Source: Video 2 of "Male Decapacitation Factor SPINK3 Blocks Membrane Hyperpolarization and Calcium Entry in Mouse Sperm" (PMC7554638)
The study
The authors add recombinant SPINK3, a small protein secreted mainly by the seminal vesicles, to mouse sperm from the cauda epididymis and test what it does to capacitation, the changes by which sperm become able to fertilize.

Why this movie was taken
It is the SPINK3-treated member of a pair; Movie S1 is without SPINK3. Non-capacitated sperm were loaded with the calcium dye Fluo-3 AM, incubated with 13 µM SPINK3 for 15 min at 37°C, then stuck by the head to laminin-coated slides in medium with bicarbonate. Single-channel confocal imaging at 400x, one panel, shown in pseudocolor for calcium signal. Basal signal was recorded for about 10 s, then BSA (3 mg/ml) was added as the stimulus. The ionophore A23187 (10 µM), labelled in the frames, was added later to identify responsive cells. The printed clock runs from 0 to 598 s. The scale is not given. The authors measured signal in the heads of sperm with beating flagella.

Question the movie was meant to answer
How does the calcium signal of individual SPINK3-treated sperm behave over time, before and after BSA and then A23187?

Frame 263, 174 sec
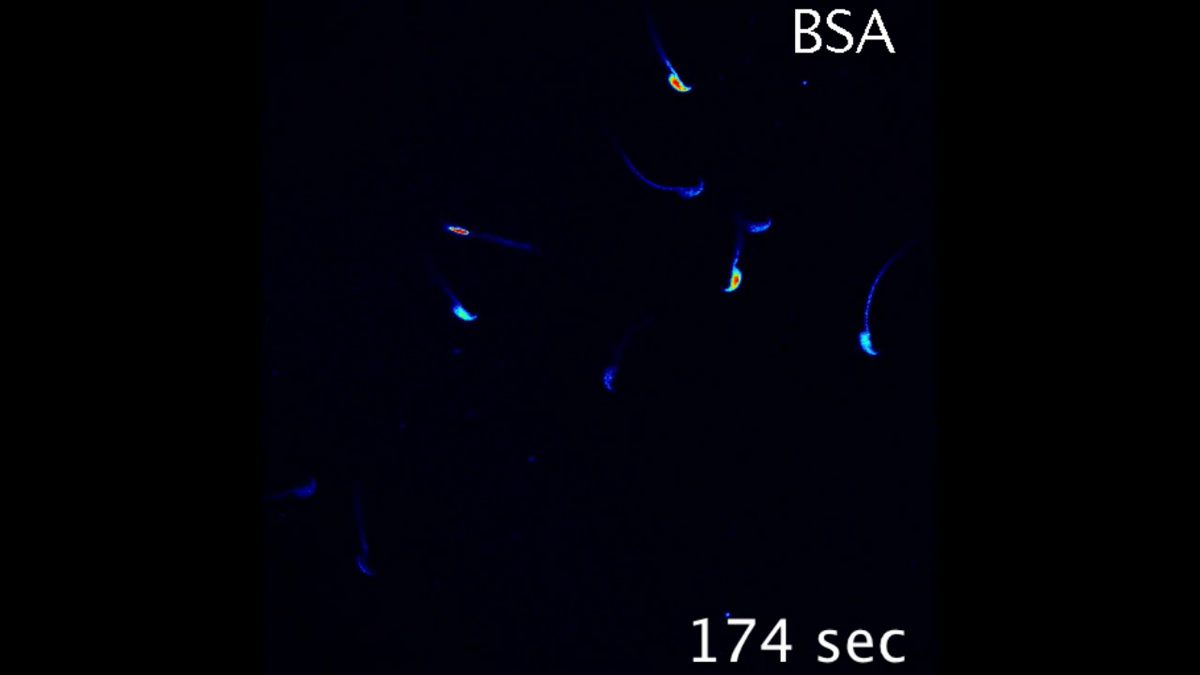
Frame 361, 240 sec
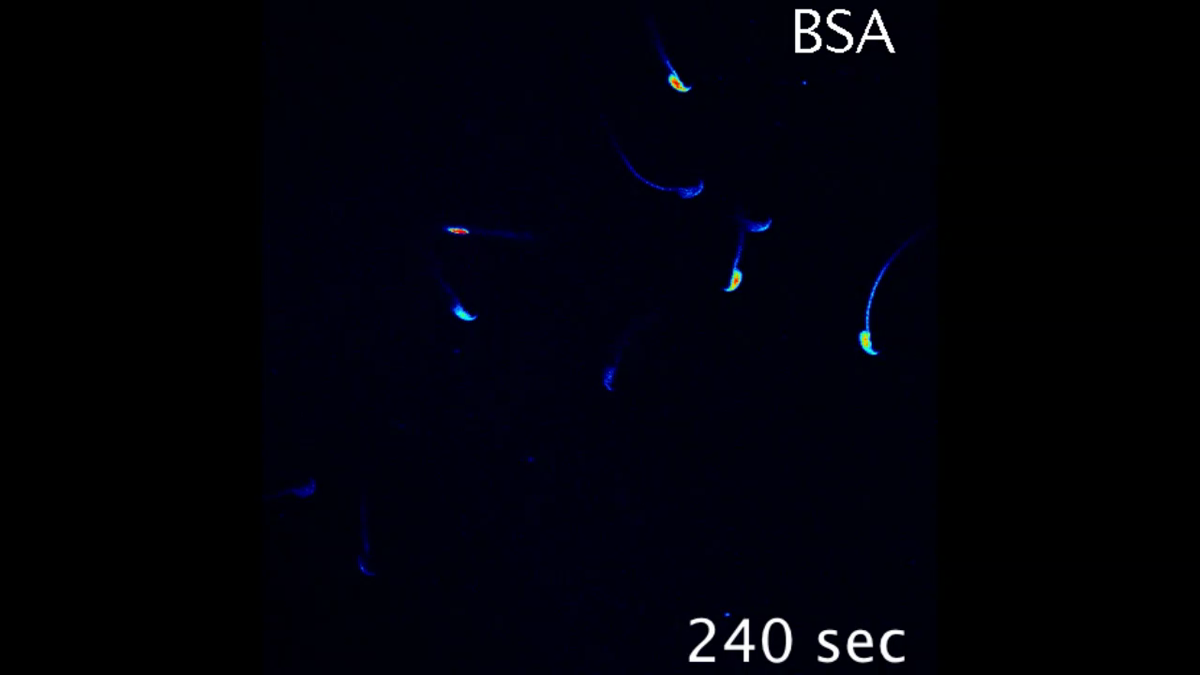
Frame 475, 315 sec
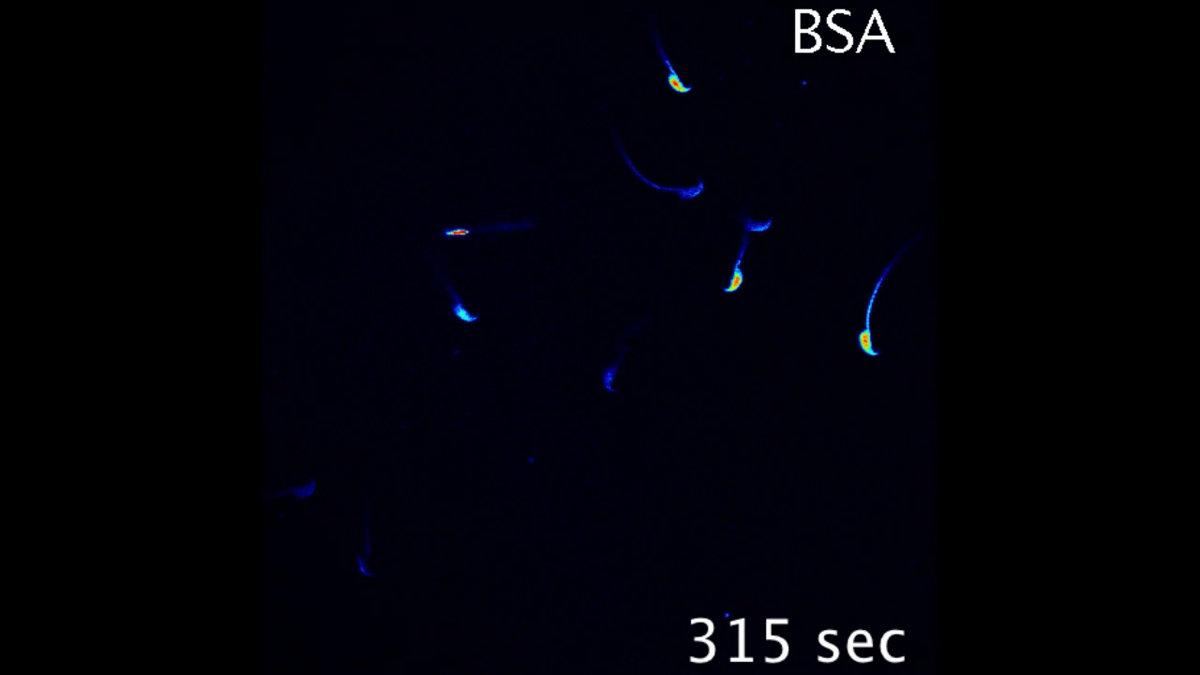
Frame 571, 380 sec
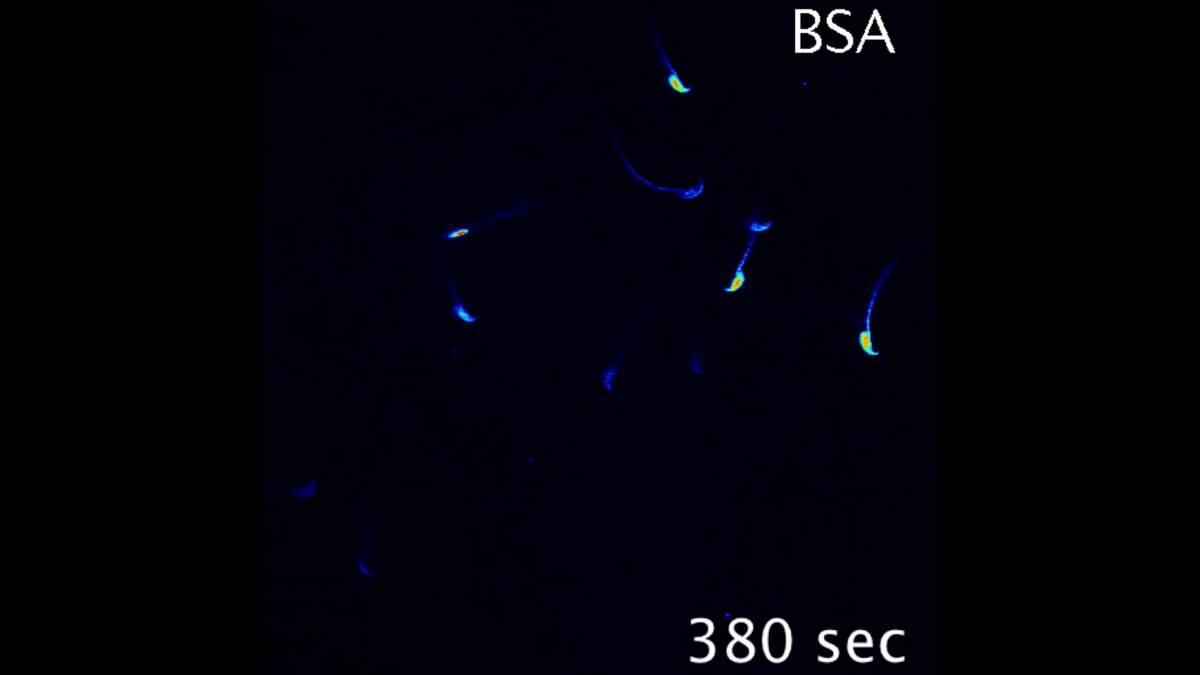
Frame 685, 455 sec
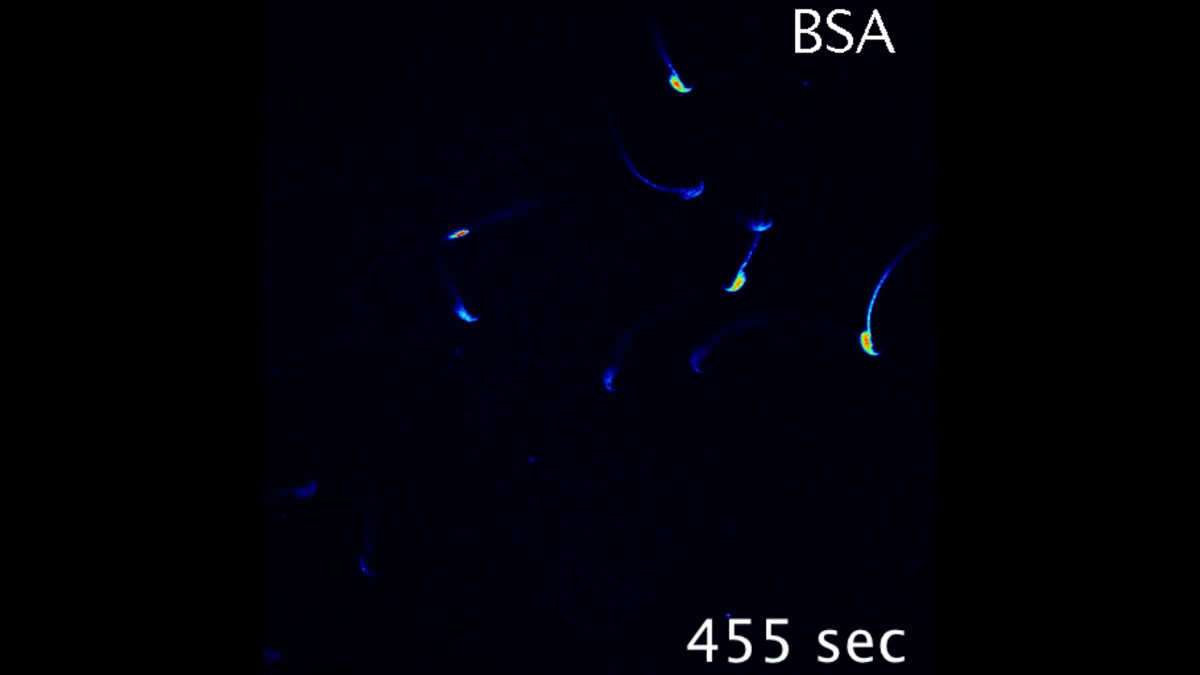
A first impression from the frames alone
One SPINK3-treated sperm switches late to a sustained high-calcium state near its own ionophore level. Seen: the head stays near its early level until about 149 s. It climbs over roughly 90 s, fastest at about 185-210 s, then stays high for five minutes and creeps slightly upward to 547 s. The flagellum strengthens over the same period. A23187 adds only a little more, so the BSA-period plateau already lies close to this cell's ionophore level. Later tail swings in both directions leave the head signal nearly unchanged, so tilt is a poor explanation. Established: the rapid albumin response in mouse sperm heads occurs within tens of seconds, and later CATSPER1-independent rises have been reported. Inference: this could be delayed escape from SPINK3 restraint, a separate store or non-CatSper pathway that SPINK3 does not block, or abrupt failure of calcium export. The slow, lasting climb looks more like a change of state than a transient.

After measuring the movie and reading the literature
One SPINK3-treated sperm fills with calcium late
One of nine sperm followed in a SPINK3-treated field gave a small early calcium response to albumin, then minutes later climbed smoothly to a high, lasting level; delayed second rises are already known in a minority of mouse sperm, and what caused this one is untested.

Albumin normally makes mouse sperm take up calcium within tens of seconds. In this SPINK3-treated field, 1 of 9 heads followed throughout ends very bright minutes later. Three tests that would explain it cannot be run here: a field without BSA, a viability dye, and a CatSper block. Cause and mechanism are therefore untested.

The rise itself is real. On the display scale the head reads 54 before BSA, 74 by 40-70 s, about 78 until 140 s, then 157 by 300-350 s and 163 by 545 s; A23187 takes it only to 169. The second climb is a smooth sigmoid, midpoint 194 s, 10-90% time 93 s. The first reader missed the small early step. The tail brightens as well.

Artefacts do not explain it: the other eight heads gain at most 3 units against 88, raw colours agree, nothing arrives beside the cell, and rotations hardly matter. In the control movie 0 of 27 heads does this, though 25 had already responded, and 1 of 9 against 0 of 27 is no difference (p = 0.25).

The nearest known result is Xia and Ren: after BSA, 17% of wild-type mouse sperm had a second head response more than 2 min later, and 23% of Catsper1-null sperm had delayed responses. I favour that reading at only 45%. Against it, the control movie should then have shown a few such rises and shows none, unless high plateaus hide them.

The main rival, at 35%, is an immotile cell losing calcium control. Its tail shows no beat in a test that detects synthetic jitter of 1 px, and its plateau equals ionophore levels. Dye retention for five minutes argues against rupture. The hook dims relative to mid-head (0.89 to 0.73), so an acrosomal change is not fully excluded. Late escape from SPINK3 is possible, since only about 55-70% of non-capacitated sperm bind it, but untested.

The paper does not report the late rise. Its SPINK3 traces end at about 95 s and cells are scored at 60 s with a 1.5-fold threshold. This cell was 1.39-fold then and 2.9-fold at 300 s, but as only beating sperm were measured, it may not have been counted.

What remains is methodological: an early window cannot separate a blocked response from a delayed one. Verdict: observation confirmed in one cell, a new case of a known kind, modest interest.

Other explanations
1. Loss of calcium control in an immotile or failing cell (35%). For: tail frame-to-frame angle SD is 0.6 degrees, whereas the same test gives 1.4, 2.6 and 5.7 degrees for synthetic sideways jitter of SD 1, 2 and 4 px, so a beat of that size near the head would have shown; plateau equals the ionophore level of this cell and of neighbours B, C, F, H (151-164); it comes to resemble heads A and D, bright throughout. Against: signal keeps creeping up for 5 min without dye loss, so gross membrane rupture is unlikely (inference). Other attached heads also show little beat, and C and B, equally still (0.4-1.1 degrees), did not rise late.

2. Delayed escape from SPINK3 block of CatSper (8%). For: SPINK3 was washed away before imaging and Figure 5A shows about 55-70% of non-capacitated sperm binding it. Against: 25 of 27 Movie S1 heads respond within 60 s, unlike this slow start; late rises occur without CATSPER1. Binding was not imaged in the movie.

3. Focus, tilt, drift, display or video artefact (4%). Against: eight other heads do not rise, about 1 px centroid shift, raw colour counts agree.

4. Spontaneous acrosome reaction (4%). For: the hook dims relative to mid-head. Against: its absolute signal rises and the hook stays visible. No acrosome marker.

Other or unknown, 4%.

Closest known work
Nearest: PMC2775032 (Xia and Ren 2009; opened, passages read). Same: mouse sperm heads, BSA, single-cell calcium imaging, early response within 20 s and a second response more than 2 min later in 17% of wild-type; delayed responses in 23% of Catsper1-null sperm; they name the second phase as a possible calcium source for tyrosine phosphorylation. Differs: no SPINK3, Fluo-4/Fura-2, BSA 5 mg/ml. Left as new: one example in a SPINK3-treated cell, sustained near its ionophore level.

PMC7554638 (source; opened): same experiment, early window only, no late rise.

PMC11560130 (opened, passages read): calcium rises, midpiece contraction and loss of motility in mouse sperm; relevant to the failing or reacting cell rivals, but with progesterone, ionomycin or fusion and often transient.

PMC9046242 (search listing only, a check, not opened): acrosomal calcium sensor; no result used.

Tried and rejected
Field-wide gain or focus drift: rejected, eight other heads do not rise. Tilt: rejected, rotations change the head little. Colour-scale inversion error: rejected, raw channel counts agree. Particle or second sperm touching the cell: none seen. Splice: smooth sigmoid; near-identical frame pairs recur about every 30 frames in both movies, as in video encoding. Tail-to-head propagation as a CatSper signature: head midpoints 189-194 s, midpiece 196-201 s, distal 192.5 s, not tail-first and confounded by focus and colour scale, so not used. SPINK3 effect by count: not significant. Earlier statement that head pattern was constant: withdrawn. Checks stopped before the control movie; repeated in 7 and 11.

